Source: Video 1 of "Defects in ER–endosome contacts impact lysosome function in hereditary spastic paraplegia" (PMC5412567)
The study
The authors use cultured human and mouse cells to study how tubules that form on endosomes behave and what spastin, a microtubule-severing ATPase mutated in hereditary spastic paraplegia, does in this process.

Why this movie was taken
It is part of the live-cell comparison of endosomal tubules with and without spastin. Both panels show living MRC5 cells (human fibroblasts, chosen because they are flat) stably expressing GFP-SNX1, a marker of endosomes and their tubules, shown in white on black. Left: mock-transfected control cell. Right: cell depleted of spastin by siRNA knockdown (KD). The white box in each panel marks a region that appears enlarged in the inset at bottom right. Spinning-disk confocal imaging at 37°C, 400 ms exposure per frame, continuous; the printed clock runs from 0 to 59.60 s over 150 frames, about 0.4 s apart. Scale bar 10 µm (main panels).

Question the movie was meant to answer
How do GFP-SNX1 tubules form, how long do they last and what becomes of them, and does this differ between control and spastin-depleted cells?

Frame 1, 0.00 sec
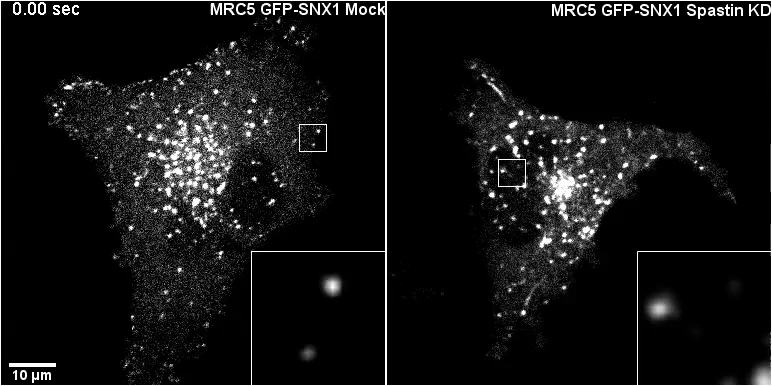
GFP-SNX1 reports the endosomes' sorting machinery. SNX1 is a SNX-BAR protein that binds phosphoinositide-rich endosomal membrane and, through its curved BAR domain, helps draw it into narrow tubules. From other work, these tubules gather receptors such as the mannose 6-phosphate receptor for return to the Golgi; microtubule motors help pull them out, and actin, dynamin and ER contacts help cut them free. Spastin severs microtubules and also binds the ESCRT-III protein IST1, so its loss could plausibly impair this cutting. The movie tests whether tubules then persist or grow longer before they break.

At the start, both cells carry many SNX1-positive endosomes, crowded beside the nucleus, probably around the microtubule-organising centre, with others scattered outward. The fainter haze, dimmer over the nucleus, is probably cytosolic SNX1 available for recruitment. The control cell's endosomes are mostly compact, including the two in its inset. In the spastin-depleted cell, a gently curved tubule several micrometres long reaches inward from near a bright endosome in the lower cytoplasm, and another elongated structure lies in the upper protrusion. The enlarged endosome has at most a slight bulge. One snapshot of one cell each cannot separate slower fission from more frequent tubule formation.

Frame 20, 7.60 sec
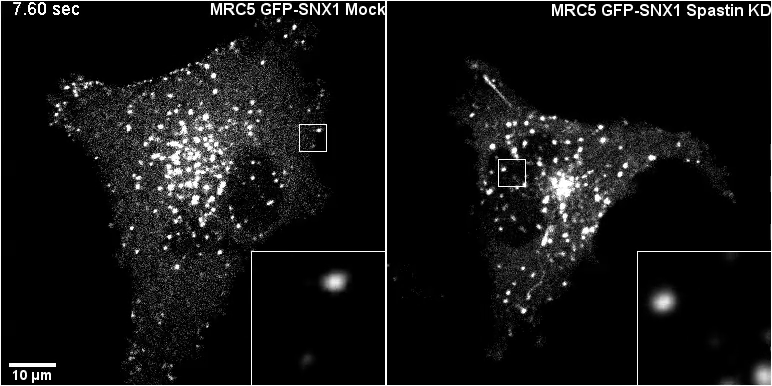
In the spastin-depleted cell, the two long SNX1 tubules persist through all 7.6 s and seem to lengthen, so tubule growth is outpacing any fission there. In the upper protrusion, the elongated structure seen earlier is now a straight, thin tubule of roughly 8 µm running from a bright endosome toward the cell body. That straightness would fit motor-driven pulling along a microtubule, although neither is labelled. The lower tubule also stays in place but becomes wavier and reaches farther inward, suggesting a flexible membrane under less even tension. A thicker rod beside the perinuclear cluster could be another tubule or endosomes lined up.

The depleted cell's boxed endosome loses its slight bulge at 0.4 s, as a dim fragment appears beside it and moves from about 1.5 to 3 µm away by 2.8 s. It may have shed a small carrier, though an unrelated endosome passing through focus is possible.

The control cell shows no comparably long-lived tubule. Its enlarged endosome briefly elongates, then is compact again, and its dimmer neighbour drifts and flickers without forming a tubule. Persistence in the depleted cell fits delayed fission, but no tubule's full life, from formation to break, has yet been followed in either cell.

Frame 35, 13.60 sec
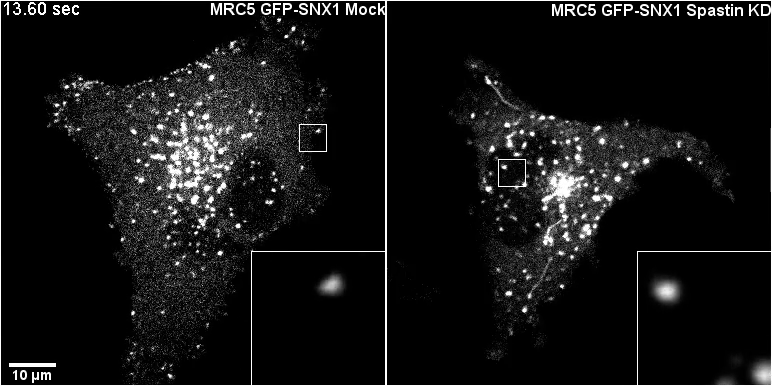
The spastin-depleted cell keeps extending SNX1 tubules without resolved fission. The ambiguous rod below the perinuclear cluster now looks like a real tubule: it bends into a hook, then sends a thin arm several micrometres toward the cluster over about 4 s. The lower tubule lengthens from roughly 7 to 9 µm and straightens, so its earlier waviness was temporary, as if slack membrane had been drawn taut. The upper one also reaches farther inward but acquires a bend. All three lead toward the cell centre, which would fit minus-end-directed pulling by dynein, probably along microtubules, though neither is labelled.

The boxed endosome in this cell stays essentially round, so spastin loss does not leave every endosome with a visible tubule.

In the control, the boxed endosome repeatedly forms a small point that retracts or turns, with no resolved detached carrier. Two tubules in the depleted cell have now lasted 13.6 s, which strengthens the case for delayed fission, but no break has been seen.

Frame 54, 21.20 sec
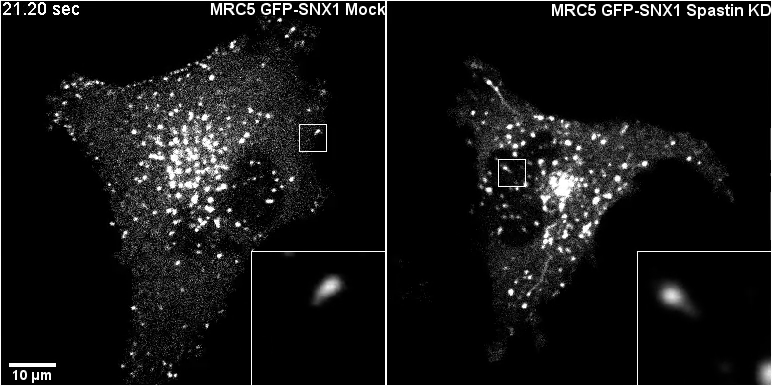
The boxed endosome in the spastin-depleted cell begins to form an SNX1 tubule, giving the first clear view of initiation here. It stays round until about 16 s, points by 17.6 s, shortens near 20 s, then carries a faint tail of roughly 1 µm at 21.2 s, still attached. This halting start would fit SNX-BAR coat assembly and weak or intermittent pulling, though neither is resolved.

The long upper and lower tubules persist beyond 21 s. Both change shape, the upper losing much of its bend and the lower bowing before partly straightening, so they remain flexible and probably under changing tension. The hooked tubule below the perinuclear cluster keeps its full arm until about 19 s; the arm then dims and its inner end draws back slightly from the cluster, but it is still joined to its endosome at 21.2 s. It has lost some tension or coat without being cut.

The control endosome also grows a short inward taper by 21.2 s. Spastin is therefore not needed to start tubules, and the contrast still lies mainly in length and persistence.

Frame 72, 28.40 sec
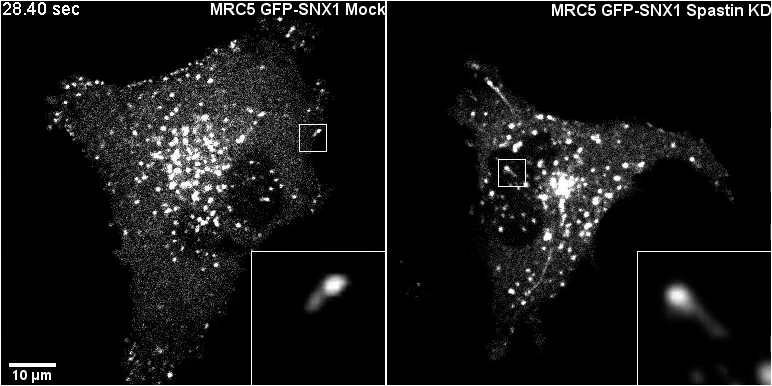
The spastin-depleted cell cuts a tubule: the hooked SNX1 tubule below the perinuclear cluster breaks near its base at 22.0–22.4 s, about 13 s after its thin arm began to extend. A short stump stays on the endosome, while the freed, curved piece, 2–3 µm long, moves inward and reaches an endosome beside the cluster by about 24.8 s. This is the first clear fission in either cell, so scission is not abolished by spastin depletion.

The same cell's boxed endosome turns its hesitant tail into a sustained tubule, which grows from roughly 1 to 2.5 µm and stays attached. Growth is fairly steady, about 0.2 µm/s, slower than typical free motor transport in other work. The limit may be membrane supply, coat assembly or a motor pulling against load; none is visible here. The tubule leads toward the perinuclear cluster, compatible with pulling along a microtubule.

The control endosome now keeps a tubule for these 7 s, but a shorter one, about 1.5 µm. By 26–27 s it narrows between the endosome and a slightly brighter tail, which could be a constriction preparing for fission or uneven SNX1 coating; the tail is still connected at 28.4 s.

The depleted cell's long upper and lower tubules remain past 28 s.

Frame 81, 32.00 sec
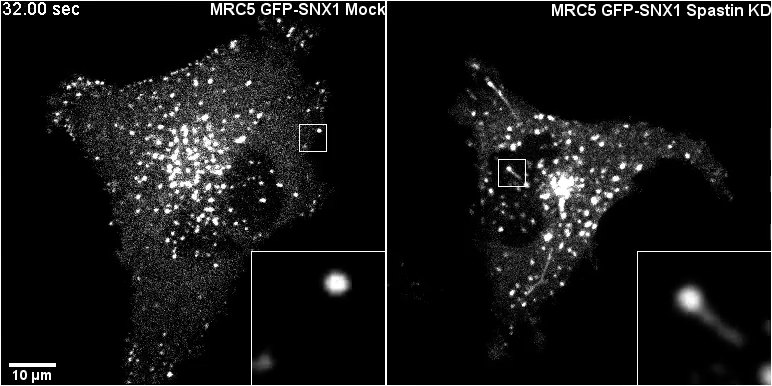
The control endosome cuts its SNX1 tubule free, the first resolved fission in this cell. The tubule is still continuous at 29.6 s, thin and slightly stretched, and at 30.0 s a swollen tip hangs on a narrow neck. By 30.4 s a gap separates a dim carrier from the endosome, which is already round again. The tubule therefore lasted about 9 s, and the earlier narrowing was probably an early sign of scission. The carrier moves inward by almost 3 µm in 1.6 s, roughly 1.7 µm/s, a speed typical of microtubule motors. Dynein is the likely one given the direction, since SNX1's partners SNX5 and SNX6 bind dynactin [PMC2714578]. Its smooth departure right after the break fits a motor already pulling under load.

The spastin-depleted cell's boxed tubule, of about the same age, has not broken. It reaches nearly 3 µm, and the endosome body shifts about 0.5 µm toward the tip, as if towed by a pull that has not severed the neck. The long upper and lower tubules also remain past 32 s. This paired contrast supports slower fission, though with one boxed endosome per cell and one shorter-lived tubule already cut in the depleted cell.

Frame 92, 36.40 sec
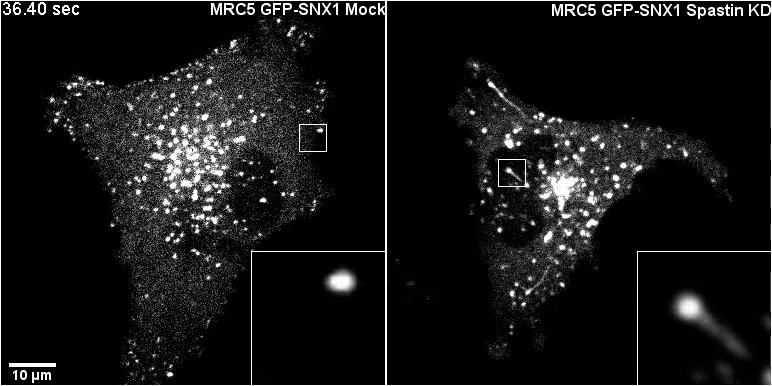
The spastin-depleted cell's boxed endosome still holds its SNX1 tubule at about 15 s of age, well past the roughly 9 s at which the control tubule was cut. The tubule peaks near 3.3 µm at about 33 s and then gains no more length to 36.4 s, as if pulling were balanced by membrane tension or the supply of coated membrane. Its neck looks dimmer near 32.8 s, then is continuous again, so this is no scission and may be only uneven coat or flicker. A tubule under pull that stays attached favours a defect in cutting over one in formation.

The same cell's upper tubule also persists. The lower one loses roughly its inner third within about 1 s, between 33.2 and 34.4 s, its tip drawing back outward and leaving only a dim patch where it had been. That looks like recoil after the tip let go or broke; loss of focus is less likely, since the rest stays sharp. In the opposite protrusion, another endosome starts a short inward tubule from about 33.6 s, so initiation continues.

In the control, the carrier has left the boxed region and the endosome is only slightly oval, with no new tubule yet.

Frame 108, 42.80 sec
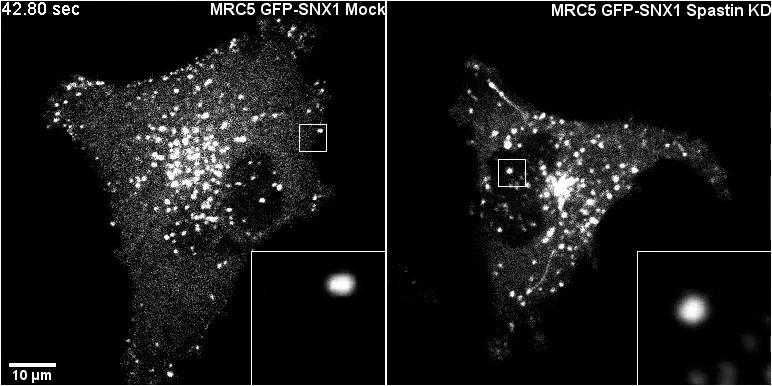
The spastin-depleted cell's boxed endosome finally loses its SNX1 tubule, in two steps. Between 36.8 and 38 s the tubule shortens from about 3.2 to 2 µm while becoming brighter, and the SNX1 signal it loses reappears in the endosome. That suggests membrane recoiling into the body after a motor let go, rather than loss of the outer segment. It then holds near 2 µm and thins from 40.8 s. At 42.4 s a faint thread still joins the endosome to a small swelling; at 42.8 s the thread is gone, the endosome is round and a faint spot lies almost 3 µm out along the same line. This is probably fission with an inward-moving carrier. The tubule lasted about 22 s, against roughly 9 s in the control: here spastin loss seems to delay cutting rather than abolish it.

The lower tubule's tip advances inward again from about 39 s, now ending in a bright swelling, and the tubule reaches at least 10 µm, so it regrew along its former course. The upper tubule persists. In the opposite protrusion, the tubule begun earlier has become a thin one of about 2–3 µm, still attached.

The control's boxed endosome stays compact, with only brief changes in shape.

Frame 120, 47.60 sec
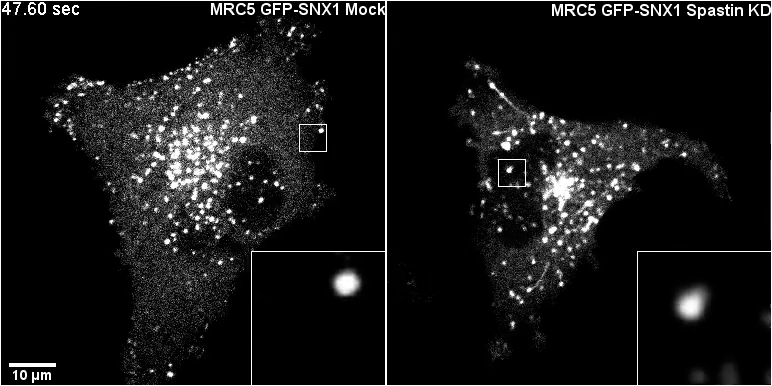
The spastin-depleted cell completes two fissions. The spot freed from the boxed endosome keeps moving inward along the old tubule's line, from 2.9 to 3.4 µm away by 43.6 s, which confirms it as a released carrier. In the opposite protrusion, the younger tubule reaches about 3–4 µm and curves, then separates by 44.8 s: its endosome is left round and the freed piece contracts into a compact carrier that moves on toward the neighbouring endosome. That tubule lasted about 10 s from its first taper, close to the control's, so not every tubule in this cell is slow to cut.

The boxed endosome may already be starting another tubule. It is round at 42.8 s, oval from 43.6 s, and by 47.6 s carries a blunt bulge of well under 1 µm pointing away from the old tubule's line, so initiation is intact.

The lower tubule loses its inner third again, shrinking from at least 10 µm to about 7 µm at 44.0–44.4 s. The bright swelling that had ridden at its tip stays behind, so the tip probably tore or was cut off while the rest recoiled. The upper tubule persists, now about 48 s.

The control's boxed endosome stays compact, about 17 s after its fission.

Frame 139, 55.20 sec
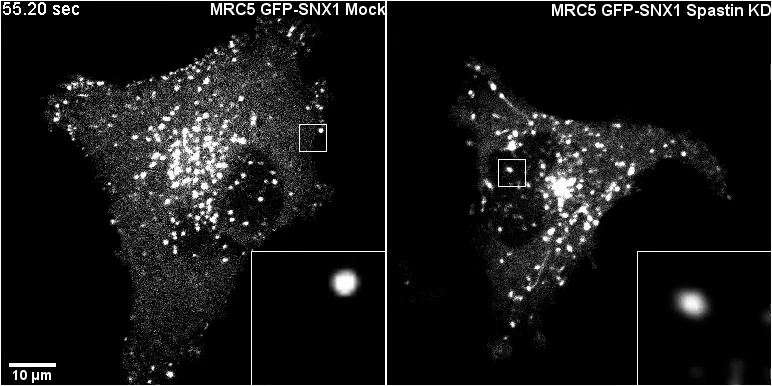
The long upper tubule in the spastin-depleted cell is cut from its parent endosome: the SNX1-coated neck between the bright endosome and the first bead on the tubule weakens at 54.4 s, falls to background at 54.8 s and does not recover by 55.2 s. Both neighbours stay bright and sharp, so loss of focus is unlikely. The rest of the tubule is still continuous inward from the bead. This tubule survived almost 55 s, far longer than the control's boxed one, yet it did break.

The boxed endosome's bulge shrinks after 48.8 s, and at 49.6 s a dim spot appears just beyond it, moving off in the same direction to about 2.2 µm by 50.4 s. The bud probably pinched off a tiny carrier, though simple retraction beside a passing endosome is possible. The endosome is round by 50 s. From 54 s it elongates again, roughly along the older tubule's line toward the perinuclear cluster, but no neck is resolved yet.

The lower tubule reaches inward again, from about 7 to 10 µm between 48 and 51 s, roughly 1 µm/s. Its tip advances steadily back along its former course, which fits a motor re-engaging.

The control endosome stays compact, with no new tubule about 25 s after fission.

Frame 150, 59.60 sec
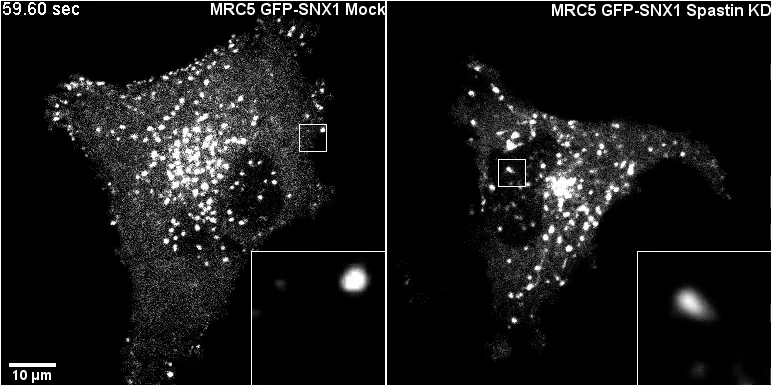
The spastin-depleted cell's long upper tubule, already cut from its endosome, breaks again on the inner side of the bead at 56.0 s. The freed membrane's outer end draws inward, the gap widening from about 1 to nearly 3 µm by 57.6 s, roughly 1 µm/s, and the rod shortens and brightens into a compact spot by 58.4 s, with a faint thread still leading inward. Tension stored in the stretched tube, a motor still pulling, or both would explain that recoil. A tubule that had lasted almost the whole minute is thus finally taken apart by breakage.

The boxed endosome is making a new SNX1 tubule: the elongation seen at 55 s becomes a tapered tail by 58.8 s, about 1 µm long and still attached at the end. It points along the old tubule's line toward the perinuclear cluster, so this endosome can probably rebuild coat and regain pull along the same track. Initiation therefore survives spastin loss. The lower tubule persists, now patchy.

The control's boxed endosome stays compact, with no new tubule about 29 s after its fission. Together, the movie favours delayed scission of some tubules after spastin loss, leaving them longer and longer-lived, though it shows one cell per condition and neither microtubules nor ER contacts.

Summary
Endosomes draw SNX1-coated membrane into tubules, probably under motor pull along microtubules, then cut them free as carriers for sorted receptors. In the control cell, the boxed endosome made brief points, then held a tubule from about 21 s that narrowed at 26–27 s and broke by 30.4 s. Its carrier left inward at roughly 1.7 µm/s, and the endosome stayed compact to the end. In the spastin-depleted cell, the boxed endosome began a tubule at about the same time. It grew to about 3.3 µm by 33 s, recoiled to 2 µm at 36.8–38 s, and was cut by 42.8 s, its carrier moving off inward. A small bud then probably pinched off at 49.6 s, and another short tail was attached at 59.6 s. Elsewhere in this cell, a hooked tubule was cut at about 22.4 s and one in the opposite protrusion by 44.8 s. A long upper tubule broke from its endosome at 54.8 s and again at 56.0 s, and a lower one persisted throughout while its inner part repeatedly recoiled and regrew.

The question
Partly. Tubules form as small points that extend or retract, both with and without spastin (21.2 s). The control tubule lasted about 9 s and ended in clear fission (29.6–30.4 s). The depleted cell's boxed tubule grew about twice as long and lasted about 22 s before fission (20.4–42.8 s). Two others, already present at 0 s, lasted almost 55 s (upper) and at least 59.6 s (lower), reaching about 10 µm, a length not seen in the control. Yet the depleted cell still cut tubules, and one lasted only about 10 s (33.6–44.8 s). This favours delayed fission of some tubules, not abolished fission, and agrees with the long SNX1 tubules seen in other spastin-depleted cells [PMC5179261]. Residual spastin or other cutting machinery could do the remaining cuts. Only one cell per condition was shown, tubules were not counted across cells, and the mechanism, whether microtubule severing or ER contact, was not visible.

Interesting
1. Tubules in the depleted cell recoil and regrow. The boxed tubule shortened while its SNX1 signal returned to the endosome, and the lower tubule lost its inner third within about a second, once leaving a bright tip behind, then regrew at about 1 µm/s. Tips may slip from motors or tear off, leaving the base uncut. Confidence is moderate, in a single focal plane. Fast volumetric imaging with labelled microtubules, plus acute dynein inhibition, would test it.

2. The depleted cell's boxed endosome pointed its last tail along the old tubule's line (54–59.6 s), after a bud in another direction. A stable track, or leftover coat at the exit site, may favour reuse. Confidence is low, from one endosome. Comparing successive tubule angles with microtubule positions across many endosomes would test it.

3. Perinuclear endosomes look more tightly clustered in the depleted cell than in the control throughout. Spastin loss might alter microtubule organisation or the balance of transport, but cell shape could explain it equally well, since HeLa cells lacking spastin become polarised with protrusions [PMC7320071]. Confidence is low. Measuring endosome distribution on shape-controlling micropatterns, with rescue by wild-type or ATPase-dead spastin, would test it.

